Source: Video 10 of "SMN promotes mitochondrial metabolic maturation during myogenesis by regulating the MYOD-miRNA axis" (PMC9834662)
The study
Spinal muscular atrophy (SMA) is caused by loss of SMN1. The authors study what SMN does in muscle cells, using cell lines, human iPSCs and muscle stem cells (MuSCs) from neonatal Δ7-SMA mice (Smn knockout carrying human SMN2 and SMNΔ7).

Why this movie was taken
It belongs to a set comparing contraction of myotubes grown from wild-type MuSCs, Δ7-SMA MuSCs and Δ7-SMA MuSCs given miR-1/miR-206. This one is Δ7-SMA without the microRNAs (probably empty-vector control; the caption does not say), from the gastrocnemius according to the related figure. MuSCs were cultured in 2% horse serum to form myotubes, then filmed under continuous square-wave electrical stimulation (25 V) with a Sony SI8000 motion imaging system. Single panel labelled "ROI 0". No fluorescent marker: the first frame is a plain grey transmitted-light image; the last is a colour motion map from motion-vector analysis, probably purple/blue for low and green to red for higher motion (no colour key shown). Frame interval and scale are not given.

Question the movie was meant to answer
Where, when and how strongly does the culture move during electrical stimulation?

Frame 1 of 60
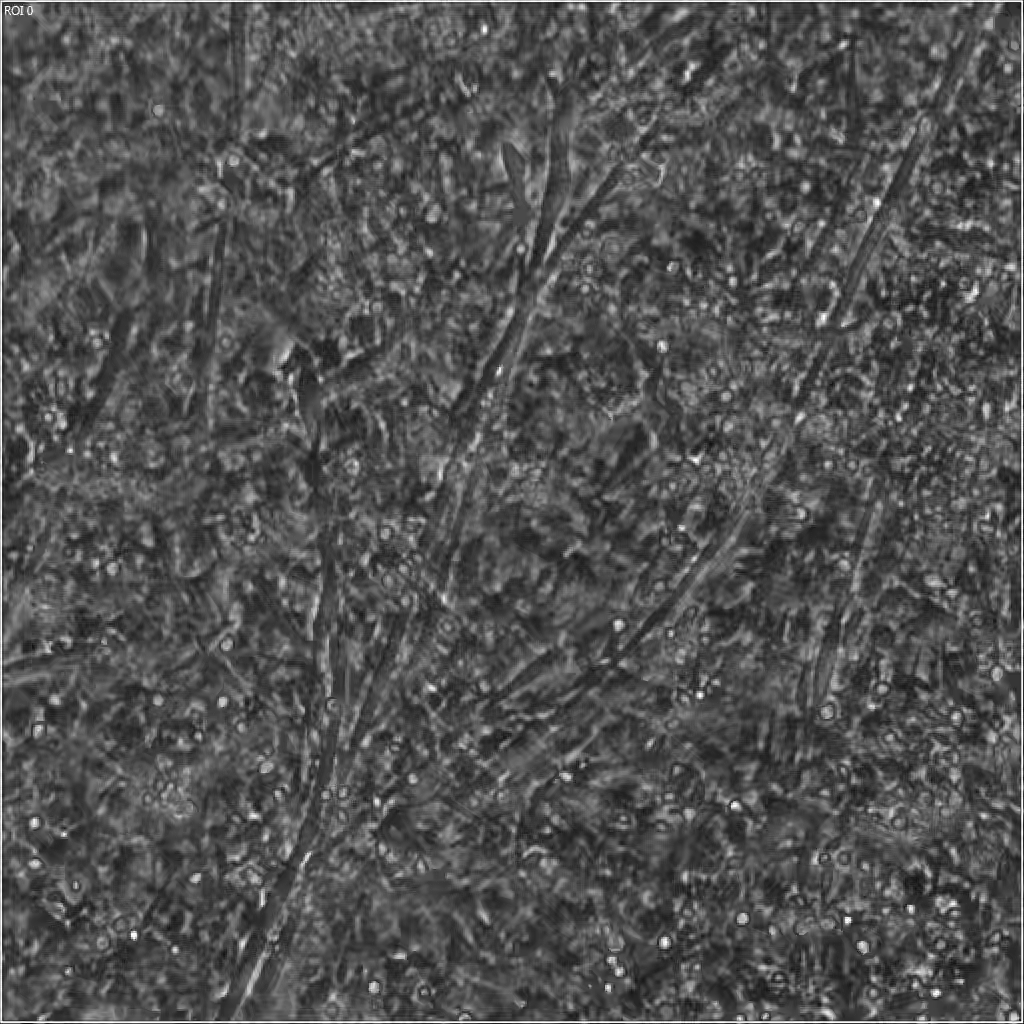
The culture contains myotubes, long muscle cells made when myoblasts descended from Δ7-SMA muscle stem cells fuse after serum is lowered. Several have formed here: thin, smooth-edged cells run roughly parallel on a shared diagonal, some crossing or apparently branching, and one long pair converges toward its lower end. They are sparse. Between them lies a crowded, granular layer, probably unfused myoblasts and other mononucleated cells, with scattered small round bodies that may be dying cells or debris.

In a mature myotube, an electrical pulse depolarises the membrane, the voltage sensor Cav1.1 opens RyR1 channels in the sarcoplasmic reticulum, and the released calcium lets myosin pull on actin. SERCA pumps then take calcium back up, and the cell relaxes. Twitching therefore tests the whole chain, including sarcomere assembly and ATP supply. SMN is best known for assembling splicing snRNPs; the experiment asks how well muscle cells short of it contract without added miR-1/miR-206.

Fusion and elongation have clearly occurred, but shape alone does not show working sarcomeres, and no striations are resolved. A single still cannot reveal whether any cell is contracting. Later movement will also need care, because a shortening myotube can drag passive neighbours attached to it.

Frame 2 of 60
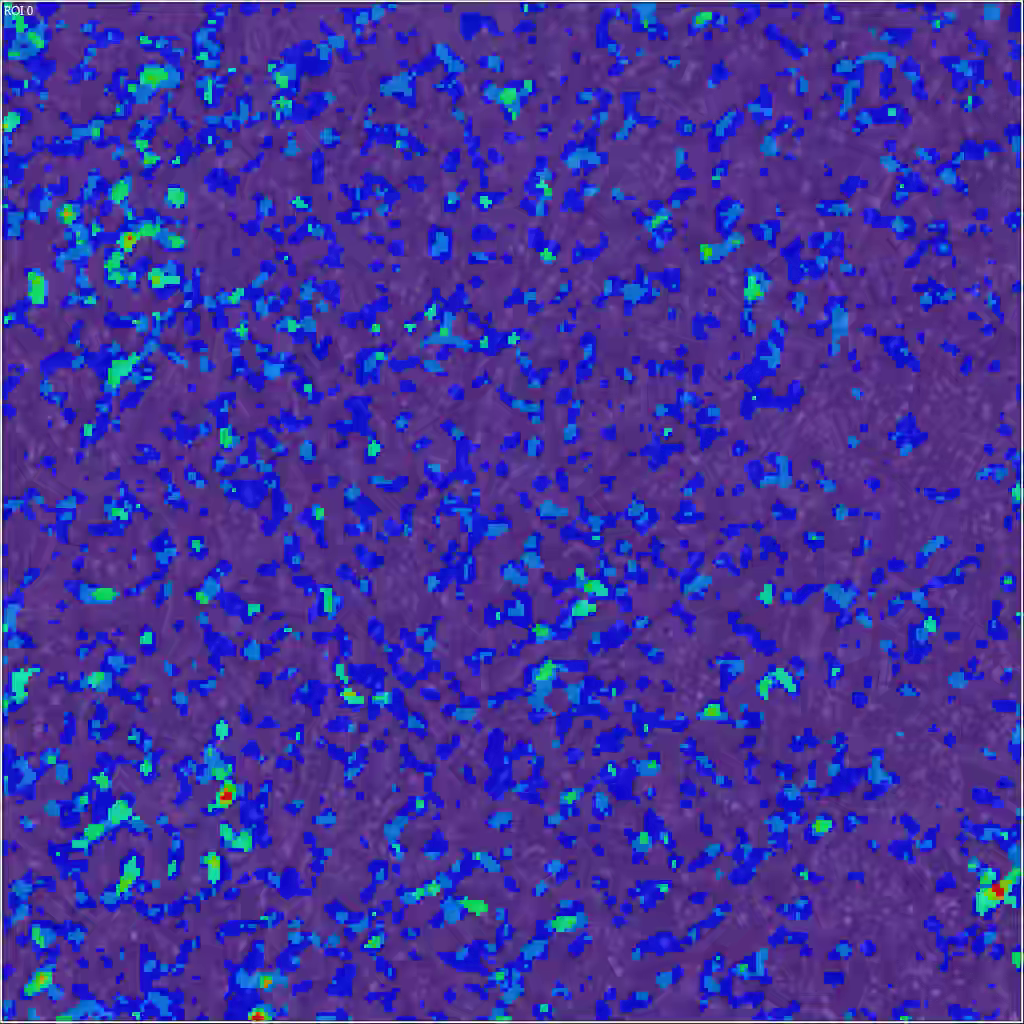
Most of the culture is nearly still at this moment, and no myotube is clearly twitching. The view has switched to the motion map, where most of the area reads low and the rest is small, scattered patches of weak movement. In an excitable myotube, the action potential spreads along the membrane within milliseconds, so a twitch should move long stretches of the cell together. Here the patches do not trace the long diagonal myotubes and are just as common over the granular layer between them.

The few strongest spots are tiny and isolated. One lies near the lower end of the converging pair, so a local tug there is possible, but it sits at the field edge and does not extend along either cell. Jiggling loose bodies, small movements of mononucleated cells or vector-matching noise would explain most of this pattern.

The culture may simply be resting between pulses, so one quiet frame does not show that these Δ7-SMA myotubes fail to contract.

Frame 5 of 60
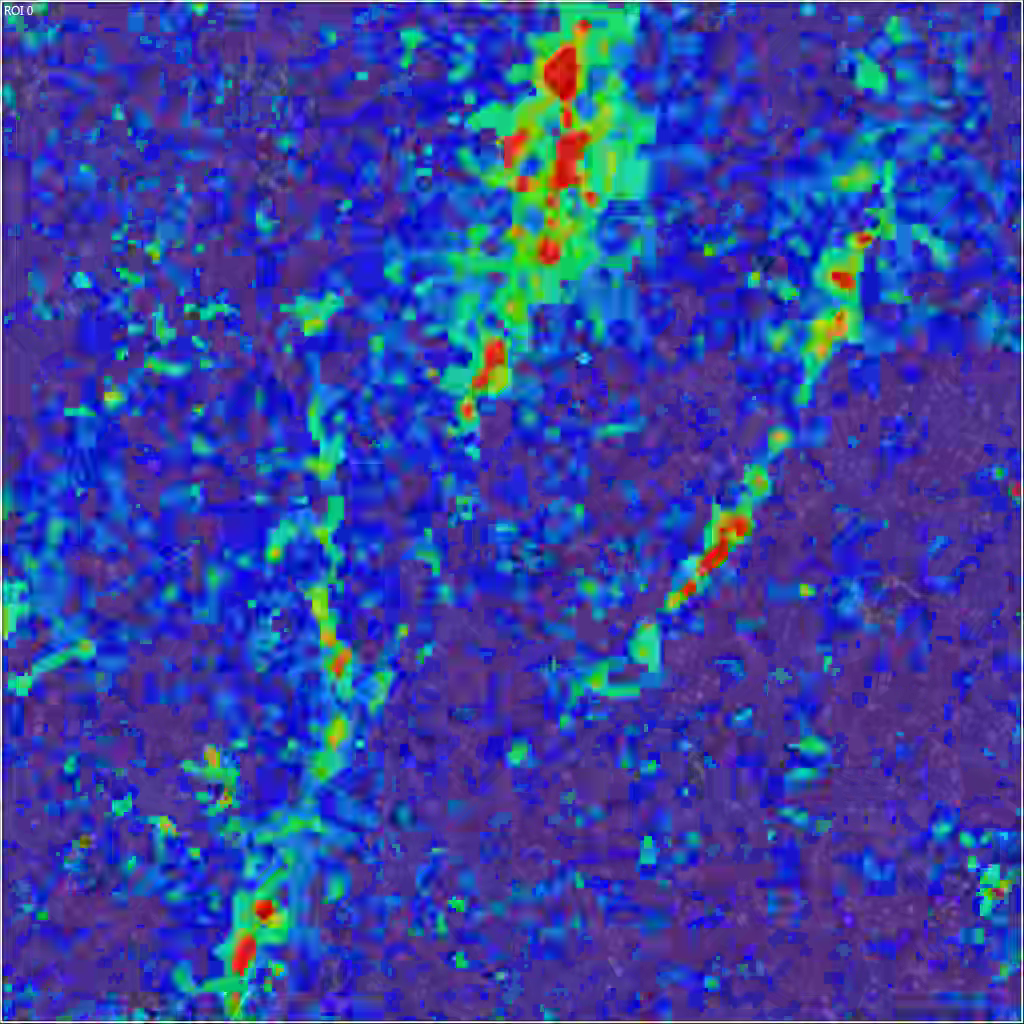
Several Δ7-SMA myotubes have just twitched, so some of these cells can couple excitation to contraction without added miR-1/miR-206. The culture was quiet one frame earlier. Now strong movement runs in three long tracks along the shared diagonal, as expected if action potentials spread along whole myotubes. This supports the earlier suggestion that the culture was resting between pulses.

The tracks are separated by quieter tissue yet start within the same frame, so the electric field probably depolarised each myotube directly. Movement from rest is probably shortening, although the map shows how much the cells move, not which way.

The broadest zone, at one end of the culture, has a strong core and a weaker fringe; the core may be one or more contracting myotubes pulling attached mononucleated cells. Movement is beaded along the tracks, perhaps from uneven sarcomere assembly or anchorage, or because some points barely shift as the cell shortens around them. Large areas remain nearly still.

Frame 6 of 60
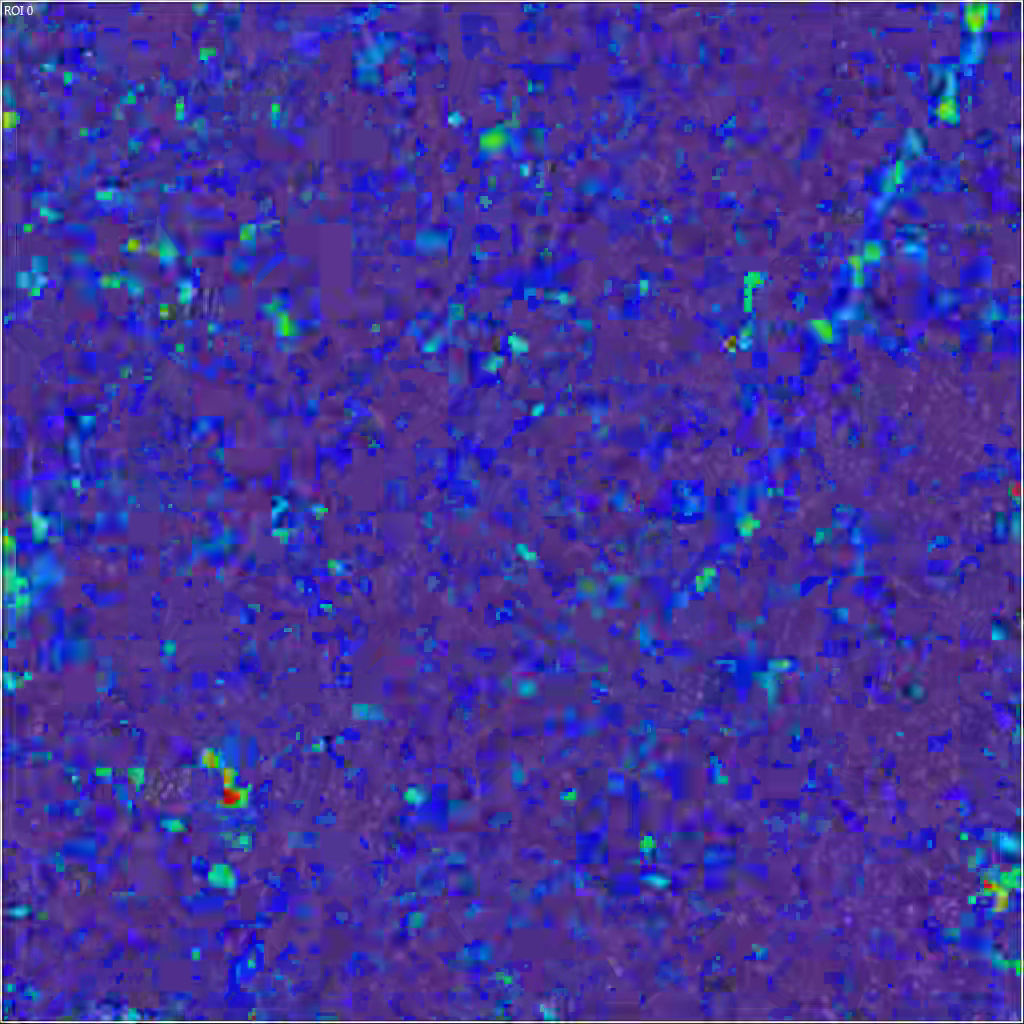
The twitching myotubes have almost stopped moving within one frame interval, but they have not relaxed. The broad zone and the track near the converging pair have fallen to background, yet the transmitted-light recording of this same culture shows both still displaced from rest. Motion-vector maps report movement between frames rather than length, so this stillness fits cells paused while shortened, with cross-bridge force probably balanced by elastic recoil and attachments.

The broad zone's weaker fringe stopped along with its core, which fits passive neighbours being dragged, though cells twitching together would do the same. One myotube still moves weakly along its upper part, now out to the field edge. In the transmitted-light recording the two ends of this upper stretch begin to draw slightly toward each other about now, so a late, weak contraction fits better than lengthening. A few small spots away from the tracks stay active in both frames, so they are probably loose bodies or matching noise, not twitching muscle.

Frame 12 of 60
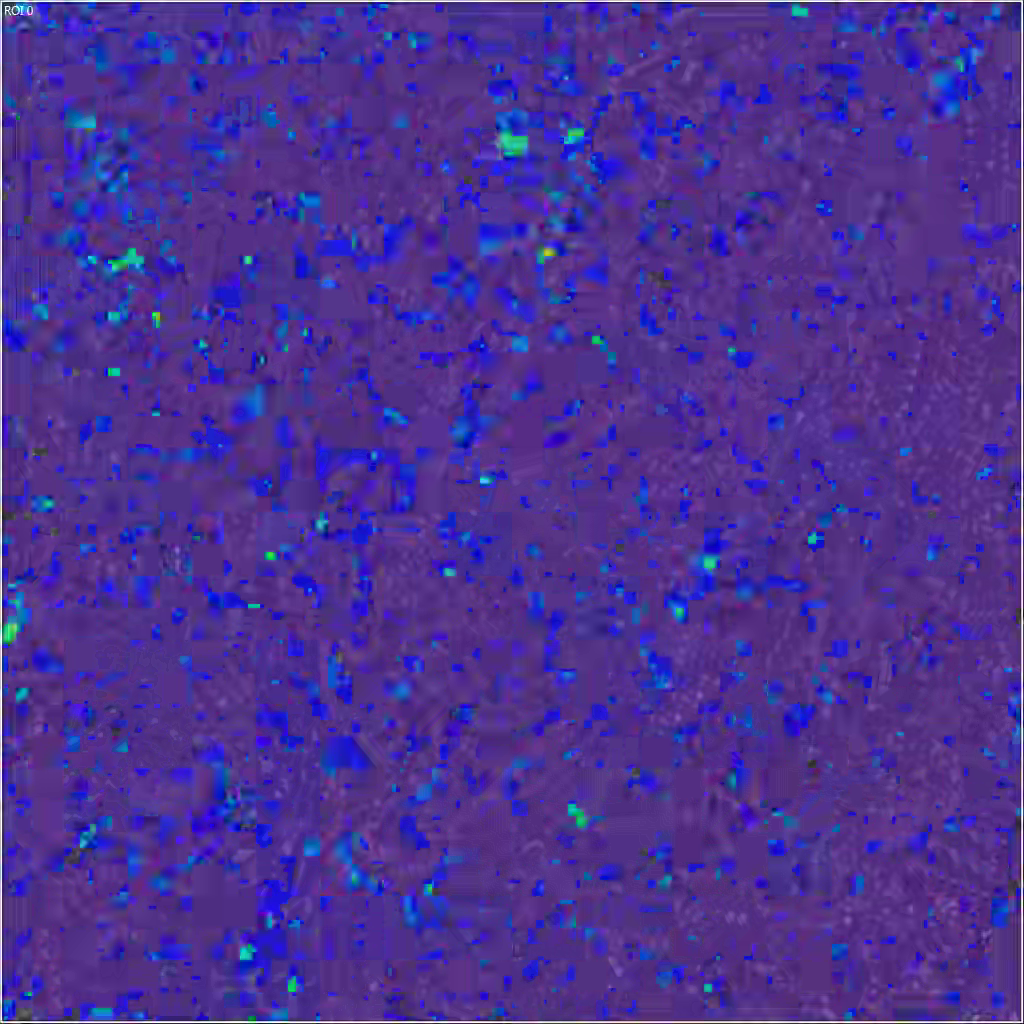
The Δ7-SMA myotubes stay short for about four frames after the shared twitch and then lengthen gradually. In the transmitted-light recording of this culture the broad zone reaches its greatest displacement and then slides back toward its starting position over the following frames, with the curved side cell returning in parallel. On the motion map this return barely rises above the flicker: a faint track near the lower end of the converging pair about four frames after the twitch, then weak patches in the broad zone. The earlier pause at peak shortening is therefore supported, and lengthening is too slow to light the tracks strongly. Calcium uptake by SERCA and recoil of stretched attachments would produce such a return.

Earlier in the interval, two frames after the twitch, weak movement continued in the upper side myotube and appeared at a short stretch of another myotube on the opposite side, which may be late responders.

Twice, separated by a quiet moment, scattered small spots brightened over the culture, including one short streak at the same place both times. They form no long tracks, so loose bodies, vibration or matching noise probably explain them better than a shared twitch.

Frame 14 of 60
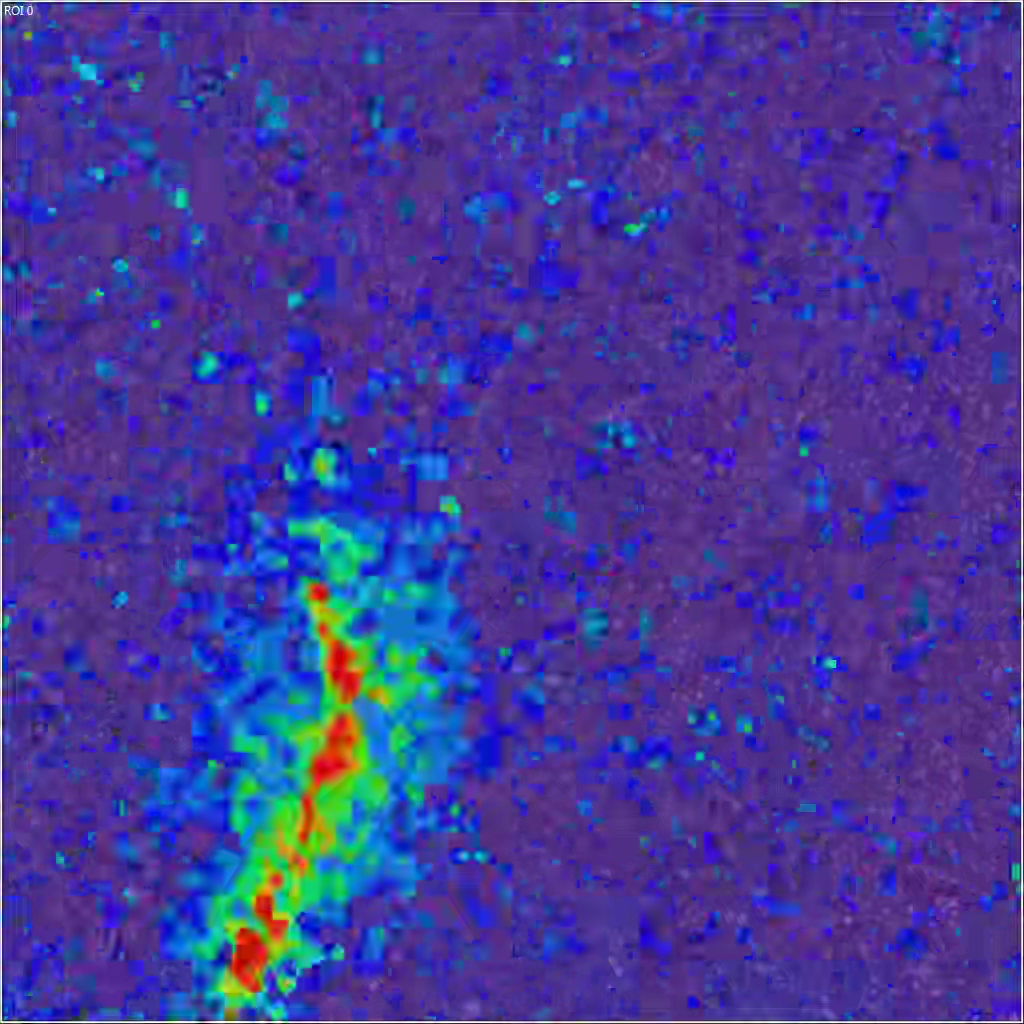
A single group of myotubes, or perhaps one cell, has now contracted strongly on its own. After two near-still frames, fast movement appears within one frame interval along a narrow, bent, beaded core that reaches the field edge. Motion weakens gradually on both sides over a belt several times wider than the core, as expected if a shortening myotube drags the attached mononucleated layer. The bend may mark where two myotubes join or cross, or one cell that curves.

Three tracks moved together in the first burst, but only this zone moves now, so at least two of those tracks stay near rest. The culture is therefore not responding as a unit. Perhaps only the most excitable cells reach threshold on this pulse while others fail or recover, or this cell fired spontaneously; without pulse timing the two cannot be separated. A late, abrupt lengthening is possible, but a fresh twitch fits the sudden start from quiet better.

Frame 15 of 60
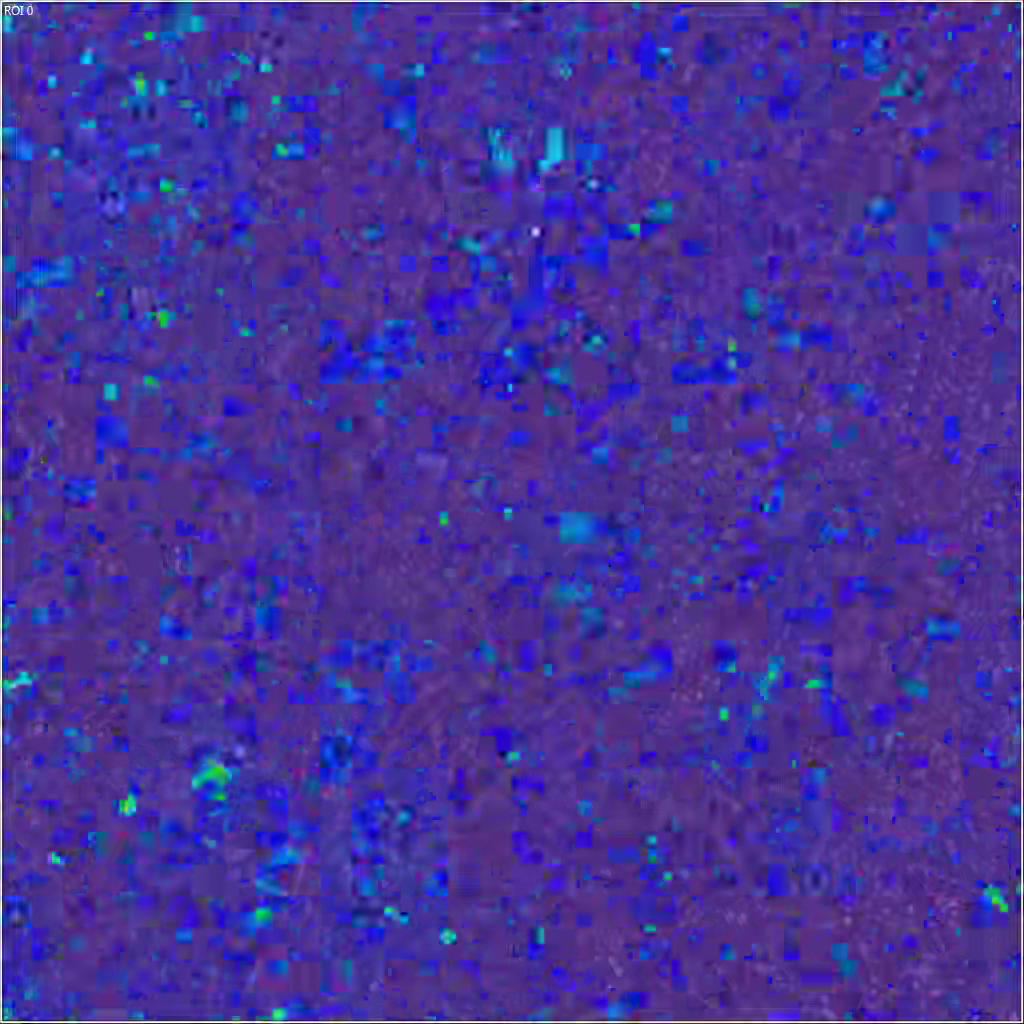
The lone contraction has stopped within one frame interval, as quickly as the first shared burst did. Its beaded core and the wide belt around it have both dropped to background, with only faint scattered patches left and one small spot beside the former core, too short to be a twitching myotube. Core and belt starting and stopping together again fits passive neighbours being pulled, rather than many cells firing independently.

No other track has lit up in turn, so the contraction did not visibly spread to neighbouring myotubes. That fits each skeletal myotube answering its own membrane depolarisation, unlike heart cells, which pass excitation on through gap junctions.

No lengthening phase stands out yet. The cell may be paused while shortened, may be relaxing too slowly to detect as SERCA clears calcium, or may have completed much of its recoil between frames. Movement along this same core in the next few frames would favour the pause.

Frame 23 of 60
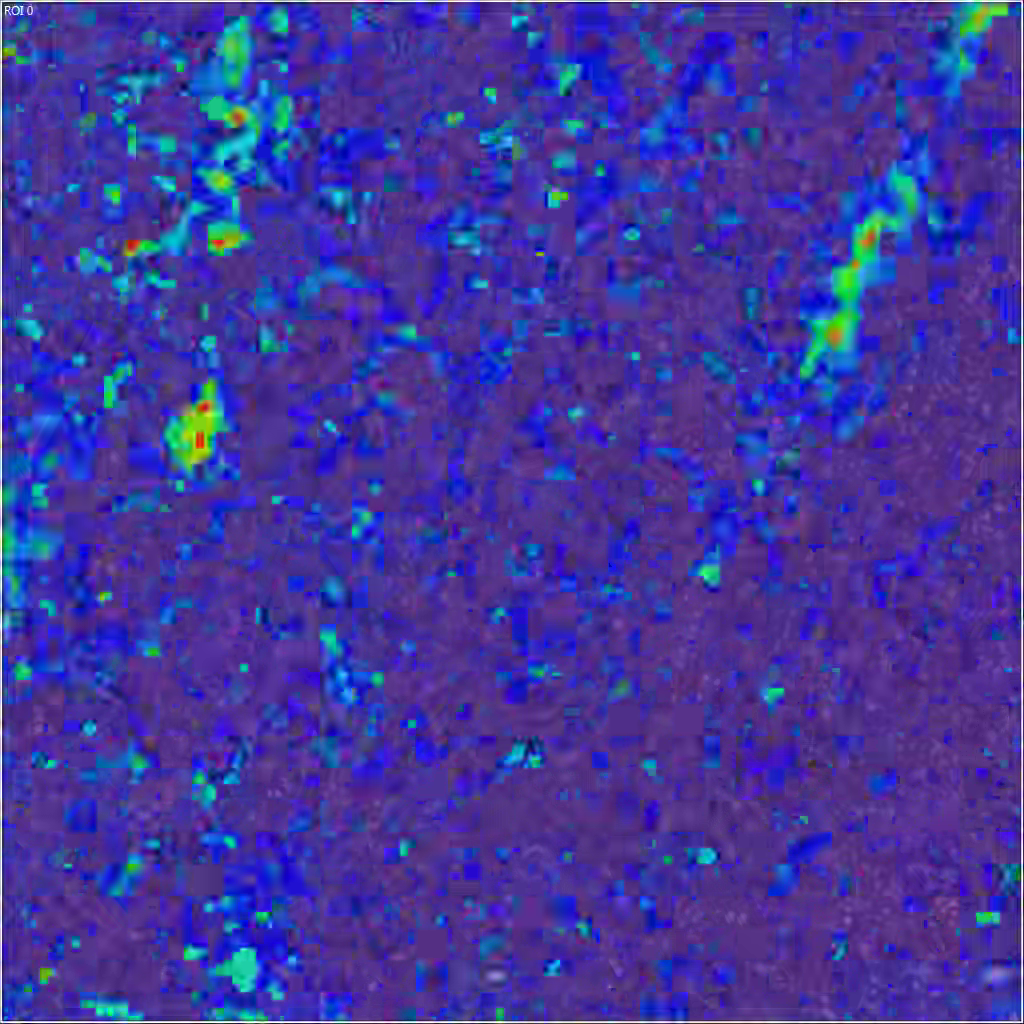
The myotubes of the first burst have contracted together again, 16 frames after they first did. After near-stillness, with only weak patches at the lower end of the former lone core, the broad zone, the converging pair and the curved side myotube all began moving in the same frame, two frames ago. The map was weaker than in the first burst, and movement ran on for a second frame in the broad zone and side myotube. In the transmitted-light recording of this culture, however, the broad zone slides almost as far as before, so one shortening was probably split between two frames rather than being feebler.

Movement has now passed to other stretches: the upper half of the side myotube, out to the field edge, and a beaded myotube on the opposite side. The two ends of each stretch draw together in the transmitted-light recording, so both are contracting late rather than recoiling. The same two places moved weakly two frames after the first burst. A repeated lag fits one shared trigger answered with a fixed delay better than unrelated spontaneous firing, and spread from cell to cell is not needed. The cause of the delay is unknown; the upper side stretch is pulled toward the middle first, so stretch may contribute.

